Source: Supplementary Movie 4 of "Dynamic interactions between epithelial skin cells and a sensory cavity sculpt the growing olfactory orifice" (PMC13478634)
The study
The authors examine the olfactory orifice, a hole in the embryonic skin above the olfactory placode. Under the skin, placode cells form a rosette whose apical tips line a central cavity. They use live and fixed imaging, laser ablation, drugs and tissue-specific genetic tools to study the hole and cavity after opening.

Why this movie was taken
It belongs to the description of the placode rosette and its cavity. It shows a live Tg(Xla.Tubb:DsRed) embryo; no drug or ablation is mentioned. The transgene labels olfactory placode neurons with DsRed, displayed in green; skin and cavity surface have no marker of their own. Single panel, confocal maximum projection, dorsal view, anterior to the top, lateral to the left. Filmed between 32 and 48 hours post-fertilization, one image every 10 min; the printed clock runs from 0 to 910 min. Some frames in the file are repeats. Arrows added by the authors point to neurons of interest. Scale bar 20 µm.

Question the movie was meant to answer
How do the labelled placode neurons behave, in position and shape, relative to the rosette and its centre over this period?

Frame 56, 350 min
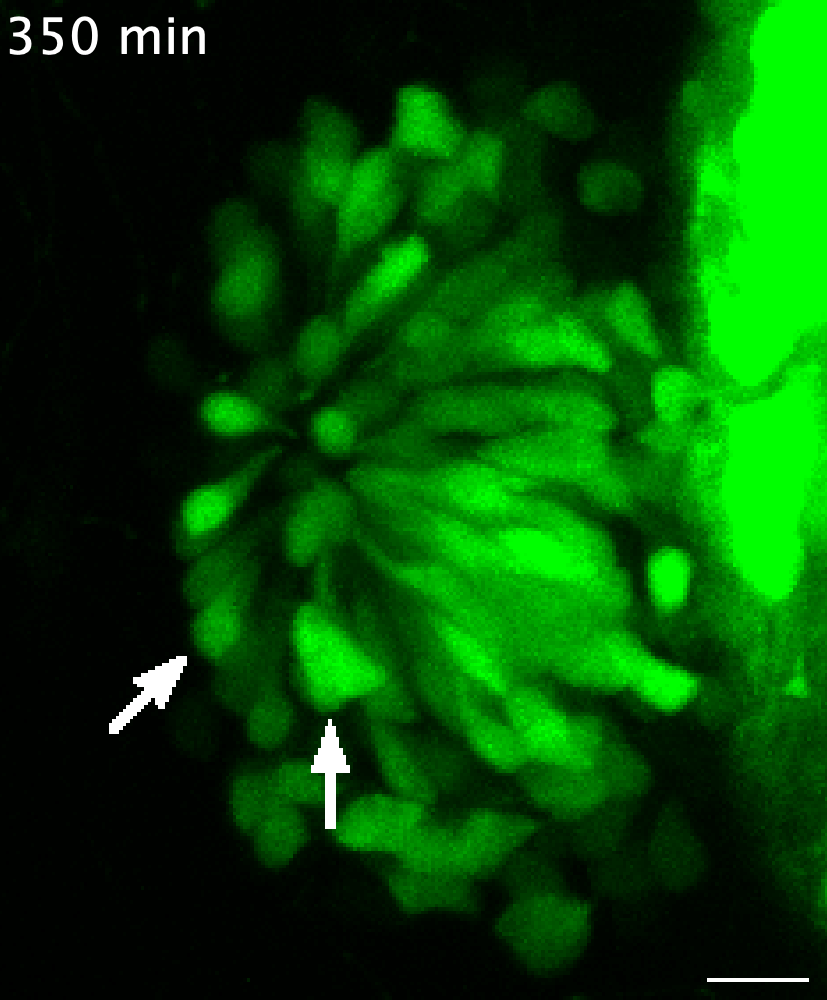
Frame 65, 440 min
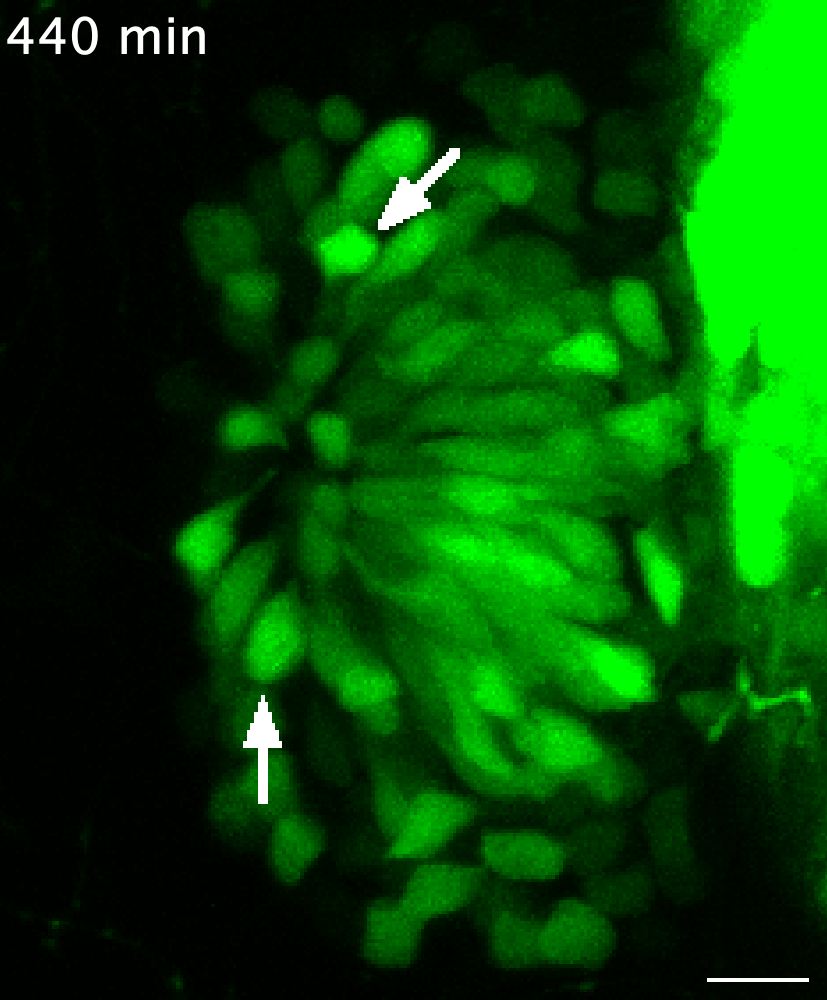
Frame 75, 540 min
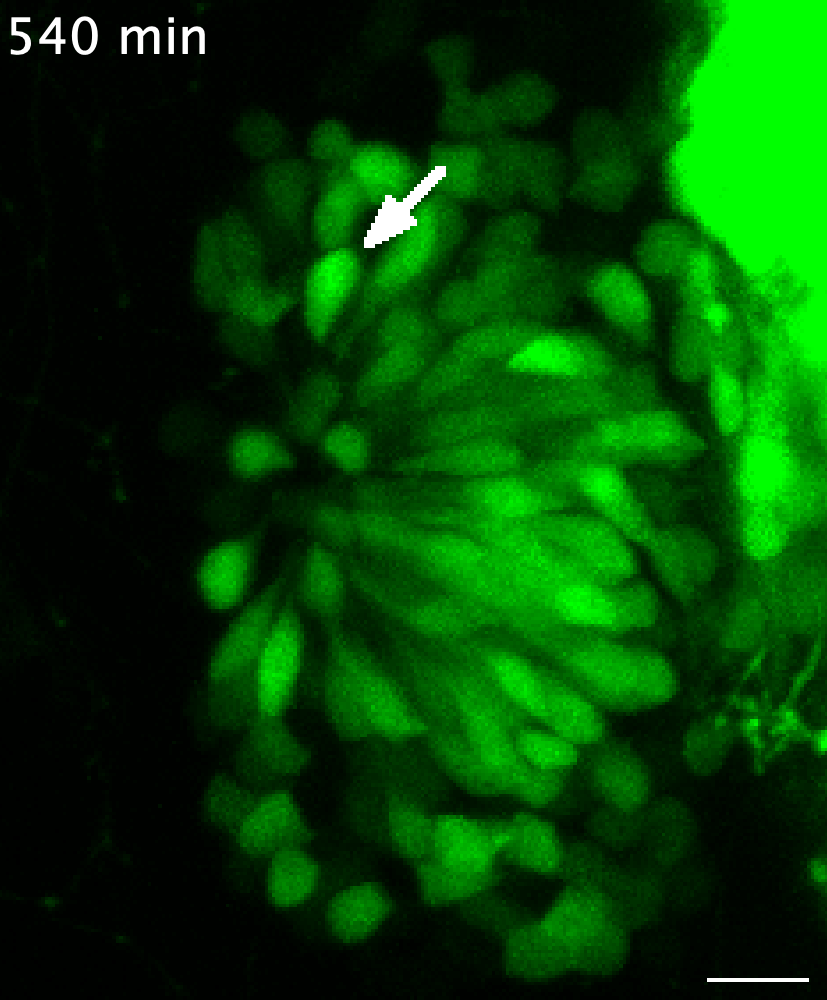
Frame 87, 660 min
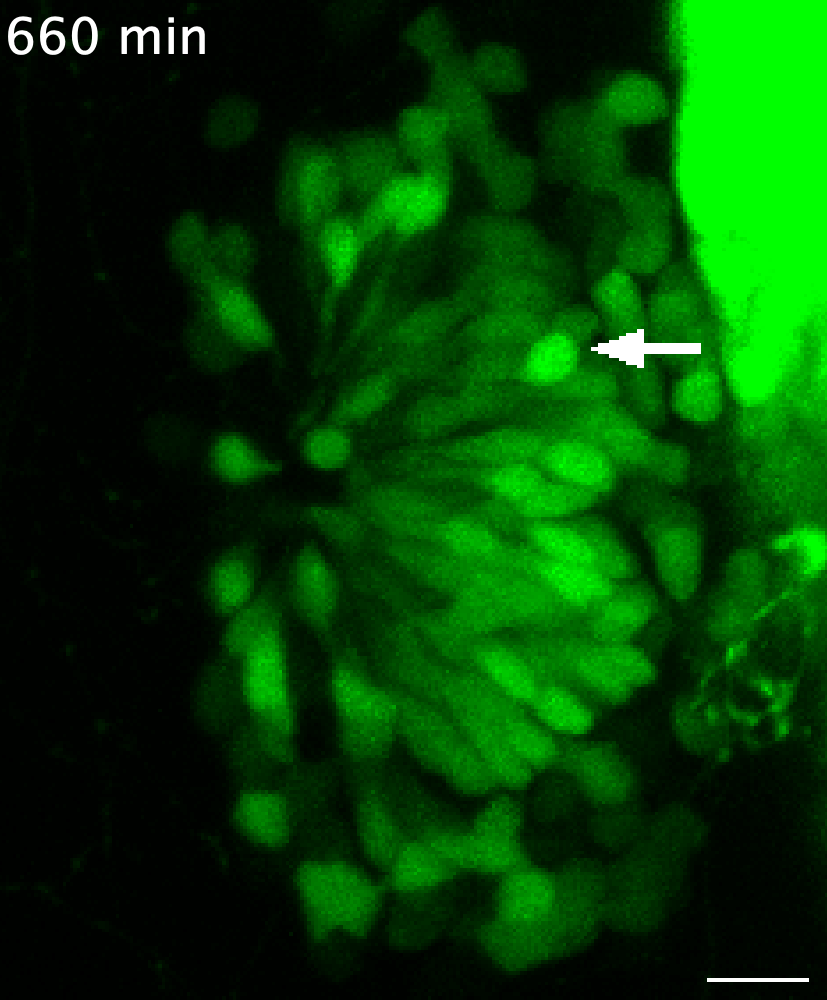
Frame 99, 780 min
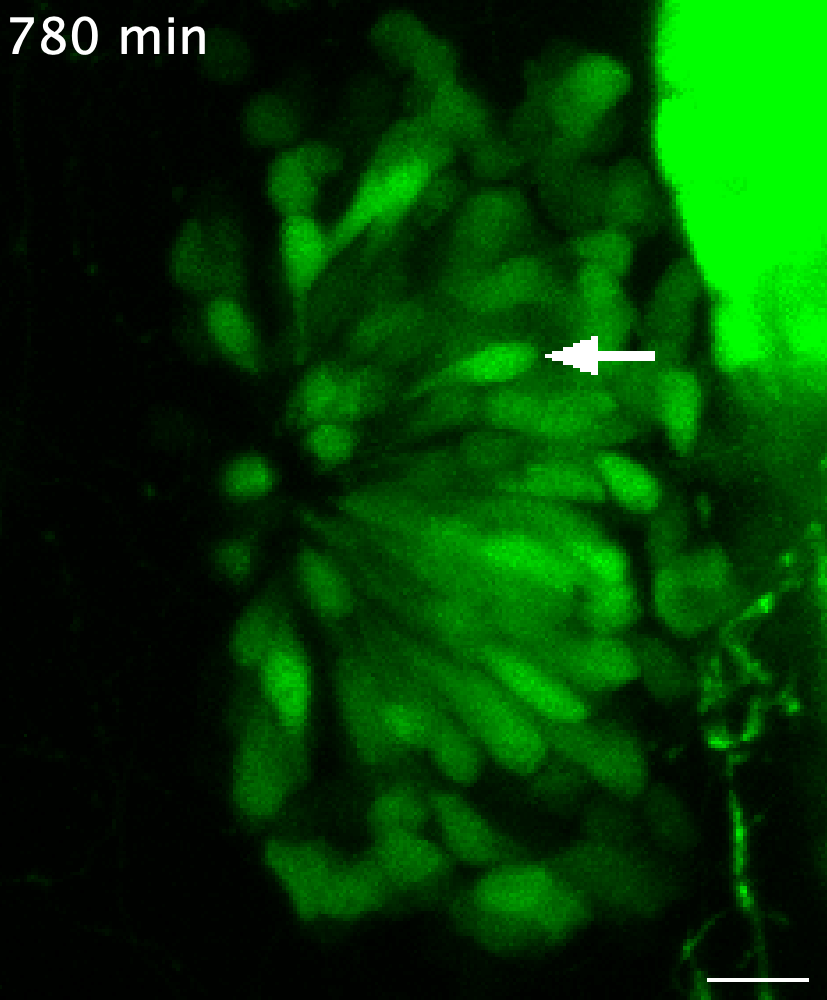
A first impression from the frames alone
A soma backs away from a stationary tip, drawing out a thin dendrite-like process. Seen: after 590 min the soma moves about 10 µm outward and rounds up. Its process becomes a slender stalk whose visible tip stays about 20 µm short of the dark centre. Known: early axons of this placode lengthen by soma displacement away from held tips (PMC5561127). Inference: dendrites may be drawn out in the same way, which would be a second route beside ordinary tip growth. The stop short of the centre is unexplained: the tip may be held by a neighbour, or a finer end may continue unseen.

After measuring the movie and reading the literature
Nerve cell body retreats, leaving a thin stalk
In the developing fish nose, one young nerve cell pushed a point towards the nasal cavity, then its body slid back about 10 µm in about an hour while the point stayed nearly in place, leaving a thin stalk; of the other three cells I tested, two did not do this and one could not be read.

What cannot be tested comes first: the movie is a maximum projection without membrane, junction or depth information, so attachment of the tip and three-dimensional movement are open. And the behaviour is rare here: of four neurons whose process I traced, one shows it.

In that anterior neuron the observation holds. Between about 500 and 600 min its point advances roughly 11 µm towards the rosette centre. From 590 to 640 min the soma moves 9.6 µm back outward and rounds up; two landmark cells give the same change of 10-11 µm, so drift is not the cause. From 600 to 730 min the visible end lies between -3.6 and +0.6 µm of a fixed point in 12 of 14 frames; in the other two the tracing runs on towards the centre. It dips by about 2 µm at 610-620 min, so the tip is nearly, not strictly, stationary. Length settles at 21-23 µm, up from 14-18. The soma creeps back about 4 µm by 690 min.

The stop short of the dark centre needs no special holder. Cavities at this age are about 40 µm long with a mean area near 650 µm2, so the rim lies some 17-21 µm from the middle; the visible end lies about 18 µm away. This is inference from size.

Was the process drawn out by the retreat? I put this at one half for this cell. For it, hardly any process was detectable on the path at 500-520 min. Against it, tracing ran beyond the teardrop's point in 6 of 7 frames at 530-590 min, and the soma moves in, out and in again, as if shuttling along an attached process. Depth change remains possible.

The other cells narrow the claim. A lateral neuron keeps its visible end in place while the soma swings sideways, with only about 2 µm gain, and the visible process then shortens. A top-lateral neuron does the opposite: its soma moves towards a held tip. An upper-right neuron moves outward but its process cannot be traced reliably. So soma position varies in both directions, and no general route of dendrite formation is shown.

The source paper uses the movie for intercalation and does not report the retreat in the text, figures and supplements examined. The principle is known for axons of this same placode (PMC5561127) and for worm amphid dendrites (PMC6400498). What is left as new is one candidate vertebrate example on the cavity side. Sparse membrane label with ZO-1, followed in 3D, would decide it.

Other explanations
1) Soma shuttling along an apically attached process laid down by 590 min, a reversible in-and-out movement rather than dendrite building. For: soma moves in about 6 µm, out 9.6, back 4, out again; traced contrast beyond the point at 530-590 min; top-lateral soma moves towards its tip. Against: little or no process on the path at 500-520 min; net length gain kept to 730 min. 0.33.
2) Projection effect: the soma changes depth, or the curved placode tilts. For: maximum projection. Against: central landmarks do not follow; neighbour above moves only about 2-4 µm. 0.14.
3) General rosette expansion with cavity growth: upper-right and posterior somata also move away from the centre, though long-span registration may drift. It may contribute to the force; it does not give the local 10 µm shift by itself, because the gap to the cell above narrows by about 8 µm. Not exclusive of the best reading.
4) Stage drift or mistaken stalk owner: drift excluded by landmarks; soma and stalk continuous at 610-740 min. 0.03.
Pushing by neighbours, active soma motility and cavity tension cannot be separated here.

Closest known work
PMC5561127 (opened), nearest: same placode; somata move away from axon tips held at the brain (retrograde axon extension). Differs: axon, brain side, earlier. Its discussion already names the C. elegans dendrite parallel.
PMC6400498 (opened): C. elegans amphid rosette; dendrite tips attach, then cell bodies move away. Differs: worm, collective bundle.
PMC9064291 (opened, passages): mouse olfactory dendrite outgrowth with centriole migration; no soma retreat in the passages read.
PMC1636330: listing only, not opened.
PMC13478634: source paper, opened.
Left as new: one candidate example, in a living vertebrate olfactory neuron, on the cavity side.

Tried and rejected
My first report offered the lateral and upper-right cells as weaker examples. The new test withdraws this. Lateral cell: visible end within -0.6 to +2.2 µm at 310-460 min while the soma moves about 8 µm mostly sideways; length only about 18 to 20 µm; from 470 min its visible process shortens to 13 µm. Upper-right: traced end jumps over 30 µm, unreadable; its soma did move out. Top-lateral: tip held, soma moves towards it, length 14 to 8-10 µm. Posterior: soma moves out from 32 to 42 µm, tip not followed, not counted among the four; medial cell not reached because the script stopped.
Low-threshold tip detection leaks into other strands; greedy tracing stops early in most frames, also in the positive case, so its misses are not evidence of absence. Registration over more than about 2 h may drift, so long-span distances to the fixed centre are approximate. Late rounding at 890-910 min: possible division, no separation seen, cell identity uncertain after 790 min.

